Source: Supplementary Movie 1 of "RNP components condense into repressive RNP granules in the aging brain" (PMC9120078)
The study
The authors examine ribonucleoprotein (RNP) granules, cytoplasmic assemblies of RNA and proteins without a membrane, in neurons of the Drosophila brain. They ask how the granules' properties, composition and function are regulated with age, mainly in the cell bodies of Mushroom Body γ neurons.

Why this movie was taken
It is the live counterpart of high-resolution images of fixed brains that look at two granule proteins together. It shows an intact, untreated brain dissected from a 5-day-old GFP-Imp; Me31B-mTomato/+ fly. Green is GFP-Imp, an RNA-binding protein; red is Me31B-mTomato, a DEAD-box helicase; yellow is where both signals overlap. Both tagged proteins come from their endogenous genes. Single merged panel, Airyscan confocal, one image every 10 s; the file has 38 frames, with no printed clock (the methods mention 15 min recordings). Scale bar 0.5 µm. The cells are presumably Mushroom Body γ neurons, though the legend does not say so.

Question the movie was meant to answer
In living neurons, how are Imp and Me31B arranged relative to each other in granules, and what do the granules do over minutes?

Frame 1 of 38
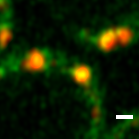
These neurons store part of their mRNA in RNP granules, membrane-free condensates held together by many weak RNA-protein and protein-protein contacts. Imp binds selected mRNAs, and in Mushroom Body γ neurons it forms granules mainly by binding its target RNAs (PMC6565635); Me31B, the fly DDX6 helicase, is known from other work to repress translation and to help organise P-body-like granules. Molecules can exchange with the cytosol, and granules can touch, fuse or demix into sub-domains, so the movie asks whether the two proteins share one phase and whether that arrangement holds over minutes.

At the start, both proteins are already concentrated in a few granules roughly 0.4 to 0.6 µm across. These sit in thin strips of cytoplasm marked by dilute GFP-Imp, winding around dark areas that are probably the large nuclei of tightly packed cell bodies. Imp shows a soluble pool; Me31B is visible only in granules and fainter specks, including one about 1.1 µm along the strip from the central granule, but its faint signal is cut off by the display, so a dilute pool may be hidden. In the central granule Imp is densest in the middle. Me31B is at the display ceiling inside the main bodies, so a Me31B-rich rim cannot be claimed and a change of hue there reports Imp alone. Two granules abut, a larger and a smaller one with less Imp; whether they are fusing, separating or merely touching cannot be told yet.

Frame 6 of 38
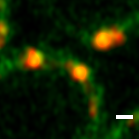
Over these 50 s the granules persist as separate bodies while their contacts and edges keep shifting, as expected of condensates that hold together loosely. They mostly move together with the tissue, so there is no sign of directed transport.

The abutting pair remains two lobes a little under 0.5 µm apart. The cleft between them fills with Me31B, reopens, and is nearly closed by now, while the smaller lobe dims and partly recovers. That could reflect intermittent bridging or material exchange, but part of the lobe tilting out of focus would look similar, and completed fusion is not seen.

A small Me31B-containing body adjoins the central granule from about 20 s, either newly arrived or newly in focus. The compact Me31B speck farther along the strip stays about 1.1 µm from that granule and brightens somewhat, so it behaves as a separate, smaller assembly. Within the main granules the densest Imp spot lies in a new place in most frames. Photon noise in the dim Imp signal would do the same, and Me31B is still too bright to grade there, so I would not read this as sub-domains rearranging.

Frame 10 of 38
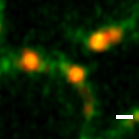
The granules keep their identity over these 40 s, while the contact between the paired bodies proves reversible. The cleft between the two lobes opens about halfway through, as their spacing rises briefly to about 0.55 µm, then fills again. By the end, Me31B-containing material spans the junction, and neither lobe has been absorbed. Two condensates that touch without rounding up into one are probably restrained by surface tension too weak, or material too viscous, for quick fusion; a tilting pair could also open and close the cleft. Fusion is possible in this system: Me31B granules both fuse and split in cell bodies of adult brain explants (PMC8064753).

Imp-rich, Me31B-poor material briefly appears against the central granule, on one side and then another, before disappearing. It may be a mobile assembly, a passing fluctuation in the soluble pool, or noise in the dim Imp signal. The small Me31B body beside that granule weakens and flickers without visible merging, so focus drift remains plausible. The Me31B speck along the strip stays compact, about 0.3 µm long. The densest Imp spot in the left granule again shifts, with no pattern that lasts.

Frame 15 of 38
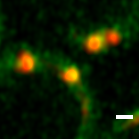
The paired granules loosen their contact over these 50 s without either losing its identity. Material first bridges them continuously, then a cleft comes and goes and deepens, and by the end they are two bodies nearly 0.6 µm apart, up from about 0.45 µm. Three granules drift together with the tissue by about 0.1 µm while the smaller partner stays almost in place, so the separation is probably relative movement of the pair, although tilt could contribute. The smaller body is now compact and round, with bright Me31B and little Imp, while dilute Imp-containing material remains in the gap. That low Imp is within the frame-to-frame scatter of this dim signal, so I would not infer that Imp has left it faster than Me31B.

The central and left granules keep their size and place. Their Imp-dense spots differ again from frame to frame, and most point the same way in the current frame, which motion between channel exposures or noise could produce. The Me31B speck along the strip from the central granule, compact until now, begins to lengthen.

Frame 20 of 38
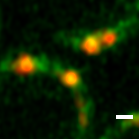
The paired granules reach their widest separation so far and then come back together without fusing, so their loosening was not the start of a lasting separation. At 160 s the larger granule bulges toward the gap while the smaller one stands about 0.6 µm away, with the faintest bridge yet; over the next 10 s the spacing shrinks to about 0.55 µm and mixed material again joins the two. The smaller granule carries less Imp than its partner, apart from one brief, more mixed moment. Because the larger granule's Me31B is above the display range, this does not show that their compositions differ in ratio. Tilt still limits the reading of the bridge.

Along the cytoplasmic strip beyond the central granule, the compact Me31B speck spreads into a longer streak, from roughly 0.5 to 0.6-0.9 µm, dimming to about half and then partly recovering its brightness. A small assembly could be loosening or breaking into pieces within thin cytoplasm, or turning so that more of its length lies in focus. The central granule stays round while its Imp brightness fluctuates without a lasting pattern.

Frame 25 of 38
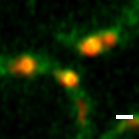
The granules hold a steady arrangement over these 50 s. The paired bodies stay about 0.55 µm apart, joined by faint mixed material. The smaller one dims and stretches about 30 s in, then becomes compact again. Touching for minutes without coalescing suggests that a viscous or scaffolded interior slows fusion, although a focus shift could explain the dimming, and the two may be neighbours blurred together rather than truly in contact.

The left granule carries a dim Me31B-containing shoulder on the side away from the central granule, brighter than in the previous minute. It is probably a smaller assembly attached to the granule or coming into focus beside it. Imp in the central granule brightens and shifts again, from the middle to one flank and then the other; with Me31B above the display range there, these flickers do not separate mobile sub-domains from rotation or noise.

The faint Me31B streak in the cytoplasmic strip shortens, breaks and re-forms without regaining its earlier compact shape, as loose small assemblies moving within a thin layer might.

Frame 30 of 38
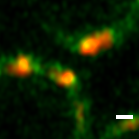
The paired granules close up again without merging, now about five minutes into the recording. Their spacing falls from about 0.55 µm to just under 0.5 µm, mainly because the smaller body moves farther than its partner. An Imp-containing gap opens briefly and then fills, and by now a broad Me31B-containing neck joins them. The smaller body is dimmer and stretched, a shoulder on the neck rather than a separate peak, though the outline is still two-lobed. The neck could be exchanging material, yet similar bridges have reversed before, and tilt or defocus would also blur the smaller body.

The central granule's Imp dims within about 20 s and then partly recovers, so lasting Imp loss or GFP bleaching is unlikely; changes this size recur from frame to frame and may be noise. Its Me31B and that of the left granule have declined slowly since the start, by at least 10%, and together, which fits mild bleaching or focus drift better than granule dissolution.

Dim, mixed shoulders persist on the central and left granules, probably loosely attached smaller assemblies. The Me31B streak fades and returns thinner, still without rounding up.

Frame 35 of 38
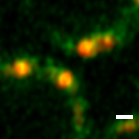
The paired granules draw apart again without fusing: the broad neck breaks up over these 50 s, and their centres go from just under 0.5 to about 0.6-0.65 µm apart. The smaller body moves against the drift that carries its partner and the other granules, so this is relative movement of the pair. A small Me31B-containing bead appears between the lobes partway through, then gives way to dimmer, more mixed material. The region of brightest Me31B in the larger body shrinks by nearly half, while that of the left and central granules does not, so bleaching or whole-field focus is not the cause. Either some of that material went into the neck or the pair has tilted; the bead may also be a third, loosely attached assembly. The smaller lobe fluctuates in Imp and ends with Imp toward its outer edge.

The central granule's Imp brightens within 30 s, so its earlier dimming was not lasting loss. The left granule looks more compact as its Me31B-containing shoulder weakens, though the shoulder does not disappear. The Me31B streak still does not round up, consistent with loose small assemblies.

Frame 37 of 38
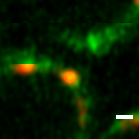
The granules show nothing new in the current frame, because it is not a new time point. Apart from its uppermost strip, it repeats the image recorded at 200 s (frame 21), with Me31B blanked across the band that holds the pair and the top of the left granule. The apparent loss of Me31B from the pair is therefore neither dissolution nor demixing, the Imp-dense spot seen there belongs to the larger granule as it was at 200 s, and the sudden shift of the central granule and streak is a return to their old positions rather than tissue drift.

The last real observation is 10 s earlier, at 350 s. The paired bodies were then still about 0.6-0.65 µm apart, but a Me31B-containing neck had formed again along one side and the smaller lobe had become broader and somewhat brighter. Both lobes had moved together by about 0.1 µm relative to the left and central granules, as expected if they share one patch of cytoplasm or are linked. Their contact is therefore still reversible, though tilt remains possible. The Me31B streak stayed elongated.

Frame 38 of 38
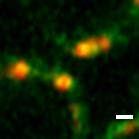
The paired granules are present with their usual Me31B signal, at positions that continue the slow tissue drift, so nothing happened to them during the repeated image; the change since 350 s is modest.

The pair ends as it began, as two bodies in apparent contact but not fused, now about 0.55 to 0.65 µm apart. The bridge is a distinct Me31B-containing lump against the larger granule, with Imp-richer material along its other edge. It resembles the bead seen between the lobes within the last minute, which favours a small third assembly there over a simple neck, although tilt could also expose it. The central granule shows two Imp-rich spots, but at this size and signal level noise could split one patch into two. The Me31B streak remains continuous and elongated.

Over about six minutes, then, Imp and Me31B share persistent granules whose outlines and contacts shift over tens of seconds, and bodies that touch loosen and close up again without completed fusion. This suggests soft bodies that coalesce slowly, if at all. Whether the two proteins occupy separate zones inside a granule cannot be read from this display, because Me31B is above its range there and the Imp pattern does not carry over from one frame to the next.

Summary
Imp and Me31B gather with RNA into membrane-free granules held by weak contacts; in other work, Me31B represses translation and helps organise such condensates. Here both proteins occupy the same few granules, about 0.4 to 0.6 µm across, in thin cytoplasm around dark, probable nuclei, from 0 to 370 s. Imp also shows a soluble pool; a dilute Me31B pool may be hidden by the display. The main granules persist and mostly drift with the tissue, by 0.5 to 0.7 µm, without clear directed transport. One pair stays in apparent contact: its cleft opens at 70 s and refills by 90 s, spacing widens from just under 0.5 µm to about 0.6 µm at 160 s, holds near 0.55 µm, closes to just under 0.5 µm at 290 s, and reaches 0.6-0.65 µm from 330 s, with bridges forming again at 350 and 370 s. The pair never fuses. A compact Me31B speck in the strip beside the central granule spreads into a dimmer streak from about 150 s. Me31B's partial disappearance at 360 s is not an event: that frame repeats the image from 200 s with Me31B blanked across a band.

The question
Partly answered. Imp and Me31B clearly share granules throughout, and over six minutes the granules persist, deform, and make and loosen contacts without completed fusion (frames 1, 8, 17, 30, 35, 38). Their arrangement inside a granule is not resolved. The authors' legend calls these dynamic multiphase condensates, but in this file Me31B is at the display ceiling inside the main bodies, so core and rim cannot be compared. Imp-rich spots change from one 10 s frame to the next with no carry-over, so photon noise would explain them as well as fast rearrangement. A single focal plane cannot separate internal changes from rotation or tilt, nor show molecular exchange directly; in cultured fly cells, photobleached granular GFP-Imp recovers only partly (PMC6565635).

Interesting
First, the paired granules part and close up repeatedly for six minutes without coalescing (frames 8, 17, 30, 35), although Me31B granules can fuse and split in cell bodies of adult brain explants (PMC8064753). A viscous or RNA-scaffolded interior could resist fusion; I am confident that they do not fuse, but unsure why or whether they truly touch. Fast volumetric imaging, with photobleaching of one lobe, would test contact, exchange and fluidity.

Second, as the pair separates, the larger body's brightest Me31B region shrinks by nearly half while the other granules' do not, and a Me31B-containing bead appears between the lobes (frames 30, 33, 35, 38). Material may move into the bridge, or a third assembly may sit there; moderate to low confidence, since tilt could do both. Volumes recorded without saturation would allow Me31B to be summed over the whole pair.

Third, the compact Me31B speck becomes a longer, dimmer streak and does not round up again (frames 10, 15, 21, 38). It could be a small assembly loosening, breaking up or turning in thin cytoplasm, or tethered to a membrane or cytoskeleton; low confidence. Membrane and microtubule markers, with microtubule depolymerisation, could distinguish these.

